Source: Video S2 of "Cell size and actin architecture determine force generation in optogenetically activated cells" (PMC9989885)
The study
The authors switch on RhoA with light in single fibroblasts on micropatterned soft gels, measure the forces on the gel, and ask how cell size and actin organisation affect the response.

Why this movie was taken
It follows force in one cell on a disc-shaped fibronectin pattern on a polyacrylamide gel (about 4.5 kPa). The NIH 3T3 cell carries CIBN-GFP-CAAX and optoGEF-RhoA (CRY2/CIBN system); blue light (460 nm) over the whole cell recruits the RhoA activator ArhGEF11. "PA sequence" probably means the series of pulses of increasing length (10 to 200 ms); pulse times are not marked. Grey: transmitted-light (bright-field) image. Red arrows: probably traction force vectors, computed from gel bead displacements. The green, magenta and red straight lines are not explained; they may be force axes and a reference. Disc size is not stated. Printed clock 00:00:00 to 01:31:15 (h:min:s), 366 frames, so about 15 s apart. Scale bar 10 µm.

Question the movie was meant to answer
Do the size, direction and location of the forces change over time during the light pulses, and if so how?

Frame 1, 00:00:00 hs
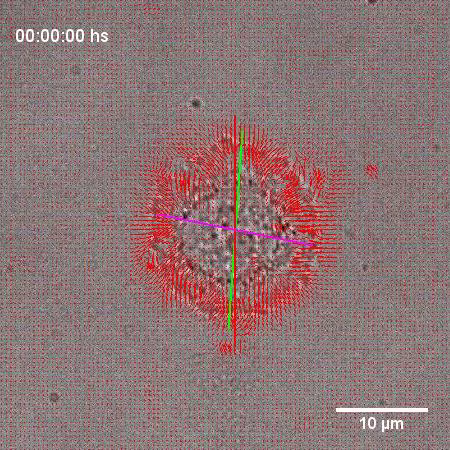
This fibroblast is held in a round shape by its fibronectin disc, and it is already pulling on the gel, probably before the first light pulse. Adherent fibroblasts keep up such a resting tension: myosin II slides actin filaments in the cortex and stress fibres, and integrin adhesions pass the pull to the substrate. RhoA sets its level by activating ROCK, which raises myosin light-chain phosphorylation, and formins, which assemble actin. Here, blue light should make CRY2 bind the membrane-anchored CIBN, bringing the ArhGEF11 activator to the plasma membrane, where it loads RhoA with GTP. The experiment asks whether this adds force, and whether the cell keeps its force pattern as it does so.

At the start, traction forms a roughly radial ring, about 20 µm across, around the granular cell body and is weak beneath its centre. This fits peripheral adhesions pulled inward and largely balancing across the cell, though arrowheads are too small to confirm the inward direction. The ring is uneven, with denser patches on opposite flanks, probably where adhesions cluster. If the unequal crossed lines are force axes, the resting contraction is mildly polarised even on a round pattern. Isolated vectors well outside the cell are probably bead-tracking noise.

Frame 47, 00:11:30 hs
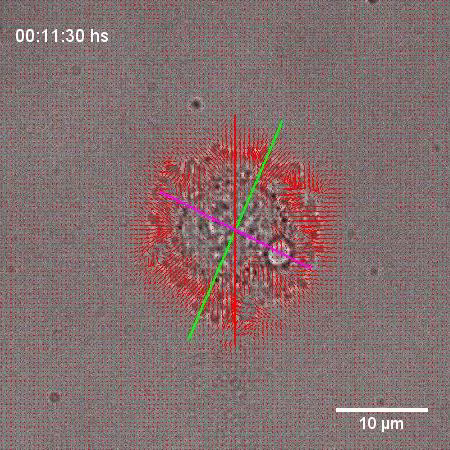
The fibroblast makes a small contractile response to the first marked light stimulation, at 10:00–11:00. If the crossed lines scale with force, from 10:15 the long one is about 16% and the short one about 14% longer than over the preceding three minutes; by 11:30 roughly half of this is lost. A rise on both axes fits recruited ArhGEF11 activating RhoA, so that ROCK-driven myosin loads existing adhesions. In comparable experiments the activator reaches the membrane in under 10 s and force rises within tens of seconds (PMC5309899). The long axis alone rose by almost as much near 3:00 and 6:45 without light, so the short axis is the better evidence.

The rise fits into one 15 s step, in which the cell's granular texture changes as much as it normally does over several minutes. The clock may therefore hide a pause at the pulse. Traction stays mainly at the rim; the vectors seem to be drawn relative to the strongest in each frame, so a sparser ring need not mean less force.

The long axis tilts by about 20° within two minutes, then wavers between about 7° and 24°.

A clear round compartment about 2.5 µm wide emerges inside one flank between about 2 and 4 minutes and persists. It is probably a vacuole or macropinosome, and it precedes the light.

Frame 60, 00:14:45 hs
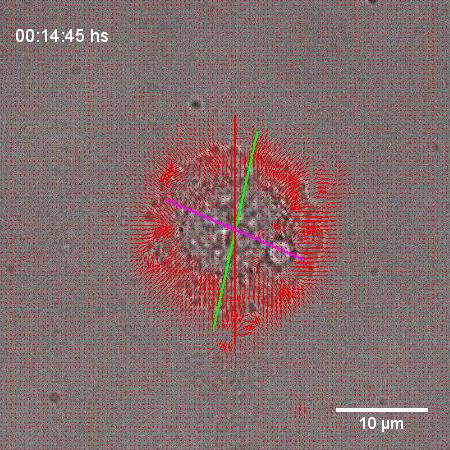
The fibroblast is relaxing from its first small light response while it redistributes traction around its rim. If the crossed lines scale with force, the short one falls by about a tenth between 11:30 and 14:45, and the long one drifts down slowly before a sharper drop in the last 15 seconds. Both end at or slightly below their level before the light. A fall on both axes over a few minutes fits RhoA inactivation and myosin dephosphorylation, with adhesions keeping their resting load.

The lower flank on the vacuole side, sparse at 11:30, carries a dense patch from about 12:00 onward, probably because adhesions there hold a larger share of the load. The dense band on the opposite, upper part of that side shifts in and out and is better read as fluctuation.

The long axis swings back toward the vertical reference, from about 23° to under 10° by 13:00, then wavers near 12–15°, so direction is loosely held on a symmetric pattern. The vacuole-like compartment persists at a similar size.

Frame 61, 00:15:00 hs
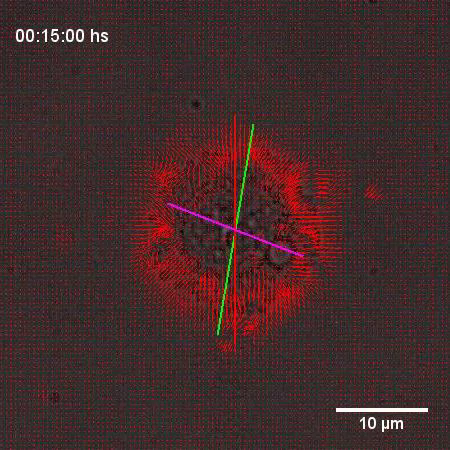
The fibroblast is back near its resting tension and shows no new contraction over these 15 seconds. Traction still rings the cell and is weak beneath the centre, and its strongest patches stay on the same parts of the rim, so the same peripheral adhesions probably still carry the load. The vectors look denser, including along the upper rim, but the bright-field image darkened abruptly in this frame, which makes arrows stand out without any added force.

If the crossed lines scale with force, the long one regains about 5–8% in length and the short one loses slightly, with the tilt easing from about 12° to 10°. The drop at 14:45 was therefore partly fluctuation, and the cell has settled close to its level before the first light.

The dimming carries no light mark, unlike the stimulation at 10:00–11:00, so it is probably a lamp or camera event and not a pulse.

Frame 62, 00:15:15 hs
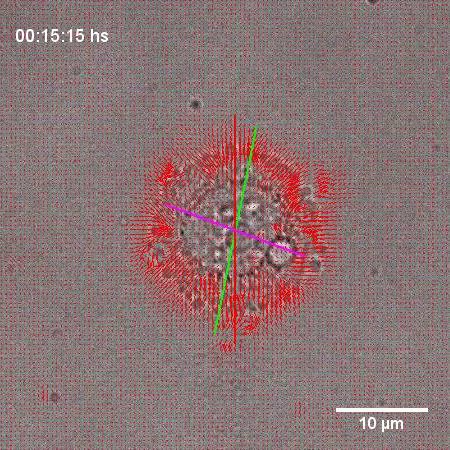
The fibroblast holds its resting tension over these 15 seconds, with no measurable rise in force. Traction still rings the cell, stays weak beneath the centre and keeps its main patches on the same stretches of rim, so the same peripheral adhesions probably carry the load. The ring looks sparser only because the bright-field image has regained its brightness. This supports reading the denser vectors at 15:00 as a contrast effect.

If the crossed lines scale with force, the long and short ones change by only a few per cent in opposite directions, and the tilt shifts by about 1–2°, all within earlier fluctuation. The vacuole-like compartment, clear again, remains about 2.5 µm wide.

The dimming lasted a single frame, carried no light mark and left no change in force. That fits a lamp or camera fault better than a pulse.

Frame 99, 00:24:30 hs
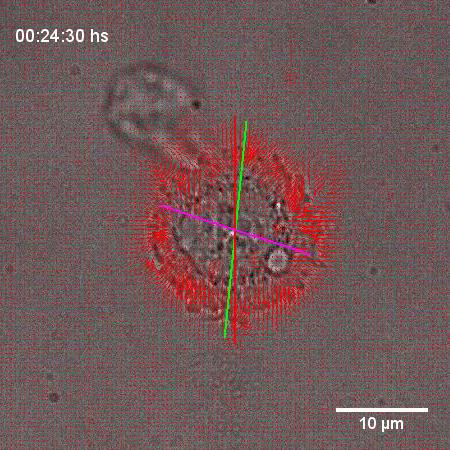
The fibroblast makes a second, larger contractile response to light marked at 20:15–21:15. If the crossed lines scale with force, they are steady from 18:00 to 20:15; by 20:30 the long one is about 25% and the short one about 18% longer. The long one loses half its gain in about a minute and a half and is back by 24:30, when the short one is still about 10% up. This fits brief RhoA activation, with ROCK and myosin loading existing adhesions, then RhoA inactivation and myosin dephosphorylation. The response exceeds the first one, as expected if the pulses lengthen.

Traction strengthens first on the lower flank opposite the vacuole-like compartment and spreads inward from the rim there, so adhesions or actin beneath the cell body probably share the load briefly. The long axis tilts to about 20° around the pulse, then settles near 6° from 22:45, so direction is still loosely held.

A granular, out-of-focus body about 10 µm wide enters the field at 23:45 and lies against the upper rim by 24:30. It arrives from outside, so it is probably a loose cell or fragment carried in the medium.

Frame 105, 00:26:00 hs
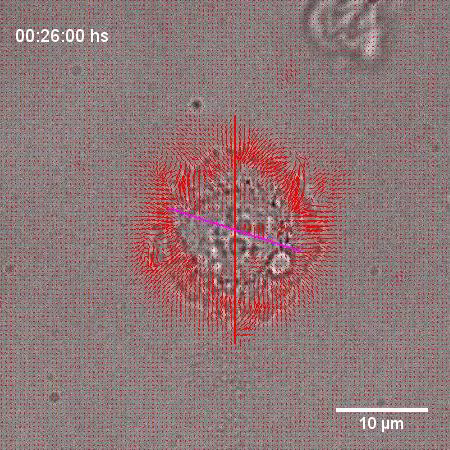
The fibroblast finishes relaxing after its second light response. If the crossed lines scale with force, the short one falls about 12%, mostly in the first 45 s. The long one holds until about 25:15, then shortens by about 8% by 25:45; at 26:00 it is hidden along the vertical reference. Decline on both axes fits RhoA inactivation followed by myosin dephosphorylation, and brings both to or slightly below their level before the light. The uneven timing suggests that adhesions unload at different moments around the rim. Traction remains a peripheral ring; it thins on the lower flank opposite the vacuole-like compartment, but the brightening image exaggerates this.

The long axis goes from about 6° through vertical to 2° on the other side, then back to vertical, again loosely held.

The granular body is not part of this cell: it passes the upper rim, turning, and travels over 20 µm within a minute, too fast for fibroblast crawling, so it is adrift or swimming in the medium. Its passage leaves no clear mark on the traction.

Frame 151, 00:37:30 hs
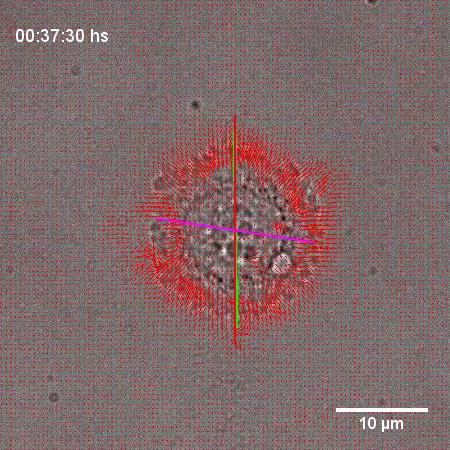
The fibroblast contracts strongly at the third marked light stimulation, 30:30–31:30, and relaxes over minutes. If the crossed lines scale with force, both sag to a low near 29:45, with no rise by 30:30. By 30:45 the long one is about 40% and the short one about 20% longer than over the preceding three minutes. The long one loses half its gain in about two minutes and is back by 37:30, whereas the short one is still about 11% up. A rapid rise and slower fall fit brief RhoA activation: ROCK-driven myosin loads existing adhesions, then RhoA is inactivated and myosin dephosphorylated. The rise again fits into one 15 s step, so the clock may hide a pause at the pulse.

Traction gains patches beneath the cell body that fade with the force, as at 20:30, so internal adhesions are probably loaded too. The long axis is near 10° at the onset, tilts to 15–18° around 32:00, then returns near vertical.

Small rounded lobes line the rim from 30:45, probably blebs from raised cortical pressure. The vacuole-like compartment is round at 30:30 and oval at 30:45, perhaps squeezed by the contraction, and is rounder again by 37:30.

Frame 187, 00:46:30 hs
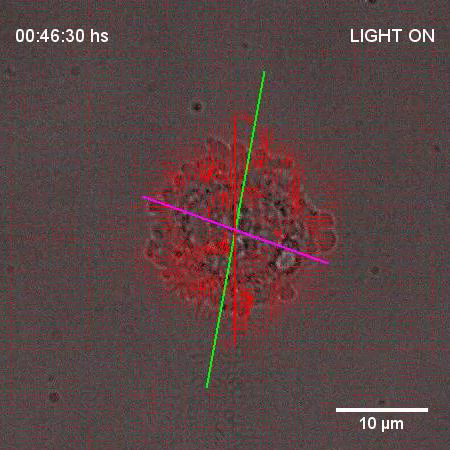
The fibroblast holds a steady resting tension until 45:45, then pulls much harder as the fourth light stimulation is marked. If the crossed lines scale with force, both stay within about 10% of their 42:00 lengths through 45:45. By 46:00 the long one is about 65% and the short one about a third longer, and they stay there at 46:30, while the tilt barely changes. Recruited ArhGEF11 probably activates RhoA, so ROCK-driven myosin loads existing adhesions. Full force within one 15 s step is fast even for this pathway, so the clock may hide a pause at the pulse.

Traction breaks into patches, with strong vectors beneath the centre. The same inward spread followed the previous two pulses, so internal adhesions probably take up load. The image dims only at 46:30, after the rise, so dimming does not cause it. The ring itself looks weaker probably because vectors are drawn relative to the strongest ones.

Clear rounded lobes, 2–3 µm wide, now fringe the rim. They are already present at 46:00 and are probably blebs, where cortical pressure lifts membrane off the actin. Lobes also lined the rim at 31:45.

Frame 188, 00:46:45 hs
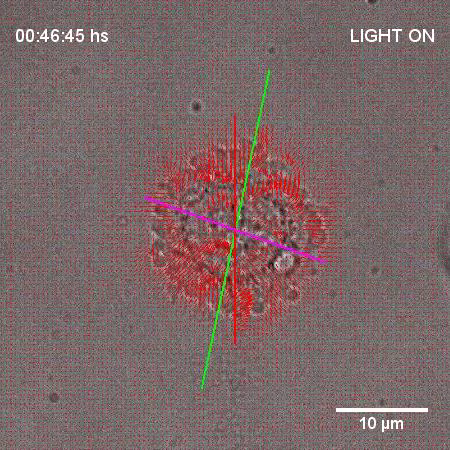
The fibroblast keeps its raised contraction 15 seconds on, in the last frame with LIGHT ON marked. If the crossed lines scale with force, the long one gains about 2% and the short one loses about 2–5%, while the tilt goes from about 10° to 12°, all within earlier fluctuation. The lines stay long although the image has brightened, which fits a real rise and not an effect of dimming. Traction is carried at the rim and also in patches beneath the cell body, as it was from 46:00. This fits RhoA–ROCK holding myosin active on existing adhesions, including some away from the edge.

The large clear lobes on the vacuole-side flank and upper rim are less distinct, while smaller ones remain along the lower rim. Blebs can retract in tens of seconds as actin and myosin rebuild the cortex beneath them, but the change in image contrast between these two frames could also hide some.

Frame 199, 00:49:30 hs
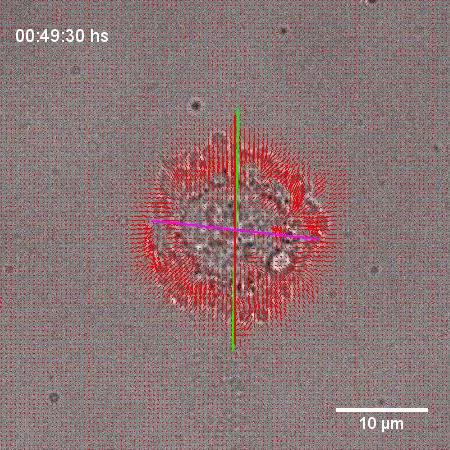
The fibroblast gives back much of its force rise over the minutes after the marked light, while keeping some extra tension. If the crossed lines scale with force, the long one holds through 47:15, then loses about a quarter of its length by 49:00; the short one falls about 13% by 49:30. Both then level off, still roughly 13–20% above their 45:00 lengths. The long axis swings from about 10° to near vertical, mostly after 48:00.

Roughly half the added pull is gone about three minutes after the rise. In comparable experiments the recruited activator leaves the membrane over about 5 minutes in the dark (PMC5309899), so a fall of this order is expected from CRY2–CIBN separation, RhoA inactivation and myosin dephosphorylation. The patches beneath the cell body fade as an even peripheral ring returns, so internal adhesions probably unload while those at the rim stay loaded.

Rounded lobes stay visible around the rim after the light mark and become fewer by 49:30, as expected of blebs that retract when cortical pressure falls.

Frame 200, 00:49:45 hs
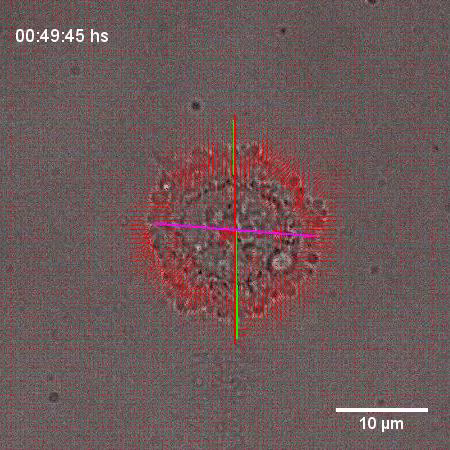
The fibroblast shows no new contractile rise over these 15 seconds; if the crossed lines scale with force, it may be giving up more tension along one axis. The long line shortens by about 9%, while the short one changes by only 1–2%. Continued myosin dephosphorylation after RhoA inactivation could do this, but one step is no larger than earlier fluctuation. The long axis only crosses vertical, by about 2°. Traction stays mainly peripheral, so the rim adhesions probably still carry the load.

The image has dimmed again without LIGHT ON marked, and the vectors look fainter, with a small patch beside the centre that is probably tracking noise. Because the long line shortens here, dimming does not always inflate the apparent force.

Small rounded lobes stand out again around the rim, including beside the vacuole-like compartment. They could be new blebs, but their return with the dimming weakens the last note's case against a focus effect.

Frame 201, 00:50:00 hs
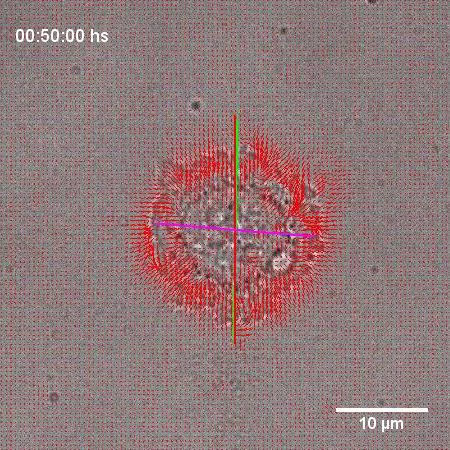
The fibroblast holds its tension over these 15 seconds, with no clear new response. If the crossed lines scale with force, the short one is essentially unchanged. The long one regains perhaps 5% of its length, though its ends are partly hidden by the reference, and it crosses vertical by about 2°. That return suggests that the shortening at 49:45 was mostly fluctuation rather than continued myosin dephosphorylation, and that some residual contraction persists.

Traction again forms a nearly continuous ring and the patch beside the centre is gone, as expected if that patch was tracking noise and peripheral adhesions still carry the load. The ring looks much denser, but the image has brightened and the lines barely change, so this is not evidence of added force.

Most of the small rim lobes fade together as the image brightens, though one beside the upper vacuole-side flank remains. Some blebs may have retracted, but the repeated coupling to brightness points mainly to focus or contrast. The vacuole-like compartment persists.

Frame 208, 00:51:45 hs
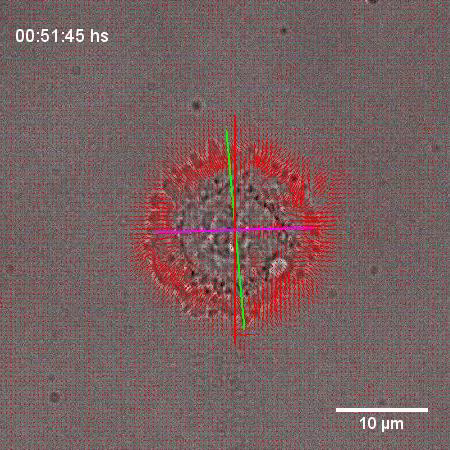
The fibroblast is probably still giving up tension along its long axis. If the crossed lines scale with force, the long one shortens by about a tenth by 50:30, dips further at 51:15, and ends some 13% below its 50:00 length, roughly back at its 45:00 level. The short one changes by only about 2%. RhoA inactivation and myosin dephosphorylation after the marked light could cause this, but the loss along one axis suggests that some adhesions unload before others. The residual contraction inferred earlier now rests mainly on the short axis.

The short axis turns steadily by about 6°. The long axis jumps between near vertical and about 10°, ending near 5° on the side away from the vacuole-like compartment, still loosely held. Traction remains in the peripheral band outside the granular cell body, so rim adhesions probably still carry the load.

The lobe outside the upper vacuole-side flank fades by 51:00, possibly a bleb retracting, although contrast drops at the same time. The vacuole-like compartment persists.

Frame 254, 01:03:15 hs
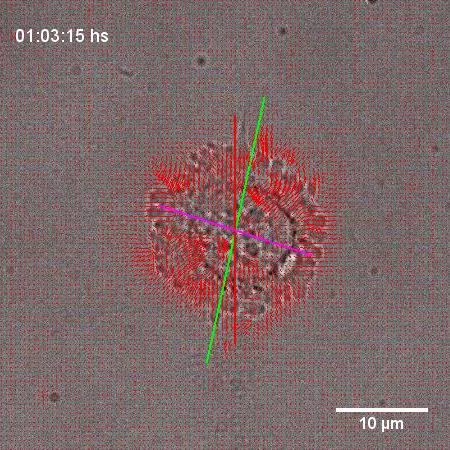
The fibroblast contracts again at the fifth marked light stimulation, 01:01:00–01:02:00, mostly along one axis. If the crossed lines scale with force, they fluctuate until 01:01:00; by 01:01:15 the long one is about 47% and the short one about 13% longer. The long one holds for nearly two minutes, and at 01:03:15, with no mark, the lines remain about 30% and 5% above 01:01:00. This fits ROCK–myosin tension outlasting RhoA recruitment. The long-axis gain is smaller than at 46:00, so the response is no longer growing from pulse to pulse.

The long axis tilts to about 10–13°, near earlier peak angles, perhaps because actin is stronger along that direction. Traction again spreads into patches beneath the cell body, still present in bright frames. The same pattern has followed the earlier strong pulses, so internal adhesions are probably loaded, although tracking errors could inflate the amount.

Lobes persist in the bright image, favouring real blebs. The vacuole-like compartment was already oval by 52:45, long before this rise, so contraction cannot explain its present shape.

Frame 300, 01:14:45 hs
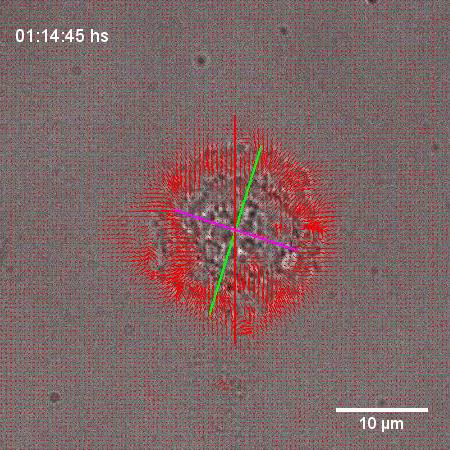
The fibroblast relaxes after its last contraction and ends a little below its tension before the pulse. If the crossed lines scale with force, the long one loses about 17% in the first two minutes and 30% by 01:09:00. It then holds nearly level before dropping again, ending about 35% below 01:03:15. The short one also falls early, partly recovers by 01:11:00, and ends about 20% down. This decay over minutes fits CRY2–CIBN separation, RhoA inactivation and myosin dephosphorylation. It leaves no sign of a lasting gain in tension after this pulse.

The larger loss on the long axis makes contraction less polarised, but that axis mostly stays tilted by 9–18° rather than returning to vertical, perhaps because the actin or adhesions have become more biased that way.

The traction patches beneath the cell body largely fade by 01:07:00, leaving a peripheral ring with a recurring hotspot above the vacuole-like compartment. Patches that appear after each strong pulse and fade with the force are more likely internal adhesions unloading than random tracking noise. The rim lobes become fewer, as expected if blebs retract when cortical pressure falls.

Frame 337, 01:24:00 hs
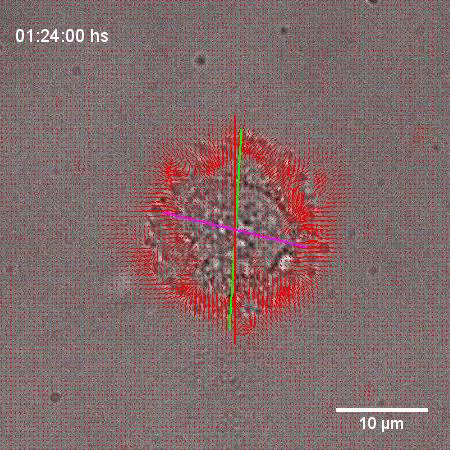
The fibroblast contracts strongly at the sixth marked light stimulation, 01:16:15–01:17:15, then relaxes over minutes. If the crossed lines scale with force, neither has risen at 01:16:15, the first marked frame; by 01:16:30 the long one is nearly 80% and the short one about 40% longer. This is the largest rise relative to rest, because the cell starts from a low tension; the lines themselves are no longer than at 46:00. They retain about 20% of extra length at 01:21:00 and 15% at 01:24:00. The order is as expected if ArhGEF11 recruitment comes first and RhoA–ROCK–myosin tension follows, although a rise within one 15 s step again suggests that the clock hides a pause at the pulse. The slow fall fits RhoA inactivation and myosin dephosphorylation.

The long axis tilts from about 7° to over 20° at the peak, then returns near vertical, so the lasting bias I suggested last time looks unlikely.

Rounded lobes ring the rim at the peak and become fewer later, probably blebs driven by cortical pressure. Traction beneath the lower flank opposite the vacuole-like compartment rises and fades with them, so internal adhesions there are probably loaded for a few minutes.

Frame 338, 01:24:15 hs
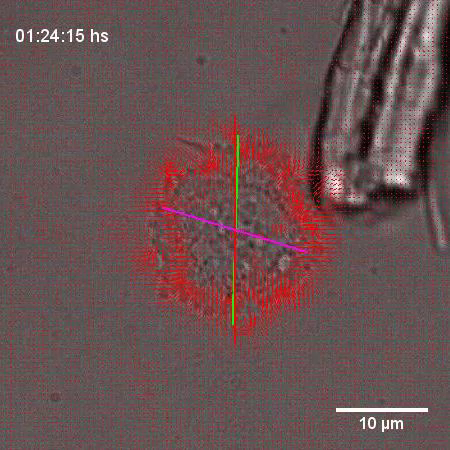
The fibroblast keeps its tension over these 15 seconds, with no new contractile response. If the crossed lines scale with force, the long one shortens by about 5% and the short one gains about 3%, while the tilt eases from roughly 4° to 2°, all within earlier fluctuation. Traction still forms a peripheral ring, strong above the vacuole-like compartment, so the same rim adhesions probably carry the load. The ring looks denser mainly because the image is darker, and the fainter compartment and lobes need not have changed.

A large striated, blunt-ended body now lies beside the cell's upper vacuole-side rim. It is probably a fibre or other debris carried in by the medium, since nothing that size could grow or crawl there in 15 seconds. Vectors beneath most of it stay tiny, so it is probably not pressing detectably on the gel. Longer ones occur only near the cell, where traction was already present. A mechanical effect on the fibroblast is therefore not evident yet.

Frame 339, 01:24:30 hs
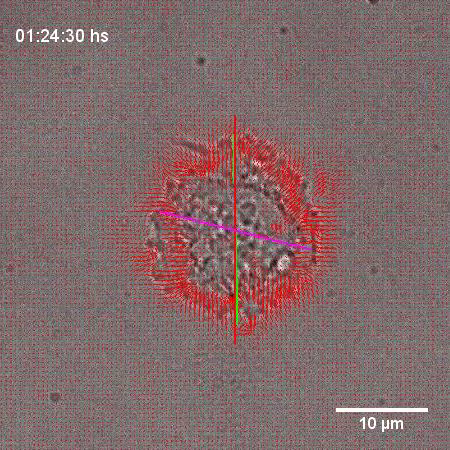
The fibroblast holds its tension over these 15 seconds, and the passing debris leaves no measurable mechanical trace. If the crossed lines scale with force, the long one changes by only about 1% and the short one gains about 3%, while the long axis crosses vertical by under 3°, all within earlier fluctuation. Traction still rings the cell, so peripheral adhesions probably keep carrying the residual myosin tension after the last pulse.

The striated body has vanished completely within one frame interval, which supports loose debris carried by the medium rather than anything attached to the gel or cell. Near where its end lay, a small cluster of vectors now sits just outside the rim, beyond a clear lobe. It could reflect an adhesion near the edge, but one frame cannot separate that from bead-tracking noise.

The vacuole-like compartment and rim lobes reappear as the image brightens, supporting the view that they had not changed at 01:24:15.

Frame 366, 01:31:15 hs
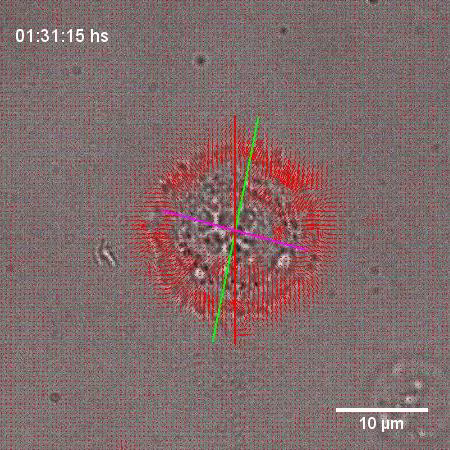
The fibroblast does not simply keep relaxing; it redistributes its tension, ending more polarised. If the crossed lines scale with force, the long one is about 10% longer by 01:28:00 and nearly 20% by 01:31:15, partly in a late step. The short one falls about 15% by 01:28:00, then partly recovers to end about 6% down. Opposite changes argue against a uniform RhoA–myosin rise; adhesions and actin bundles along one direction probably gain load as others let go. No light is marked. The late step falls about 15 minutes after the last pulse, but is too small and brief to call a response.

The long axis tilts to about 14° by 01:26:45 and holds at 11–14°. Traction remains peripheral, smoothing on the flank opposite the vacuole-like compartment as lobes there fade, perhaps through bleb retraction.

A second clear compartment, nearly 2 µm wide, appears inside that lower flank by 01:28:00 and persists, probably another vacuole or macropinosome with no evident link to force.

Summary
This fibroblast pulls on its fibronectin disc through peripheral adhesions loaded by actomyosin, and answers each light pulse with a brief extra contraction. Blue light should bring ArhGEF11 to the membrane, activating RhoA and then ROCK and myosin. Traction already rings the cell at 00:00:00. LIGHT ON is marked six times, from 10:00, 20:15, 30:30, 45:45, 01:01:00 and 01:16:15. If the crossed lines scale with force, neither has clearly risen in the first marked frame, and both are longer in the next one: the long line by about 16, 25, 41, 66, 42 and 77%, the short one by about 14, 18, 19, 35, 12 and 30%. The added pull on the long axis halves in about 1.5–3 minutes, as expected if RhoA is inactivated and myosin dephosphorylated, and both axes return to within about 15% of their previous level. In other 3T3 fibroblasts, force also returned to baseline after local RhoA activation (PMC5477492). Each rise fits into one 15 s step in which the cell's texture changes as much as in several minutes, so the clock may hide a pause at the pulse. From 01:24:30 to 01:31:15 tension shifts between axes without light.

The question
Largely answered, for one cell and in relative terms. Size: force rises at every marked pulse and relaxes within minutes. The long-axis gain grows over the first four pulses, then is smaller at the fifth and large again at the sixth, which fits a graded response nearing saturation if the pulses lengthen as planned. The first response is close to spontaneous fluctuation. Direction: the long axis stays within about 25° of the vertical reference, often tilting further at or soon after a pulse but also wandering without light. Location: resting traction is peripheral; the stronger pulses add patches beneath the cell body that fade with the force. Unexplained lines, vectors apparently rescaled in each frame, possible hidden pauses and the lack of an unstimulated cell prevent absolute forces, true rise times and proof that light is the cause.

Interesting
1. Each strong pulse makes contraction briefly more polarised on a round pattern. The long-to-short line ratio is about 1.35–1.5 before pulses and 1.6–1.8 after the second to sixth, then falls back, so there is no lasting trend. Existing actin bundles along one direction may gain most myosin force. Moderate to high confidence in the pattern, low in the cause; image actin and paxillin through pulses, with unstimulated controls.

2. Traction spreads inward at the pulses and clear rounded lobes fringe the rim at the stronger ones; both subside as force falls. Internal adhesions may be recruited, while raised cortical pressure drives blebs. Moderate confidence, since most rises come without a visible focus change; use fast confocal imaging of membrane and adhesions, with ROCK or myosin inhibition.

3. Clear compartments appear at about 2–4 min and by 01:28:00, both persisting. They may be macropinosomes or vacuoles. The first turned oval at the third pulse and rounder afterwards, then was oval again without light. Moderate confidence that they are fluid-filled, low for any link to RhoA; test with fluorescent dextran uptake, with and without light.

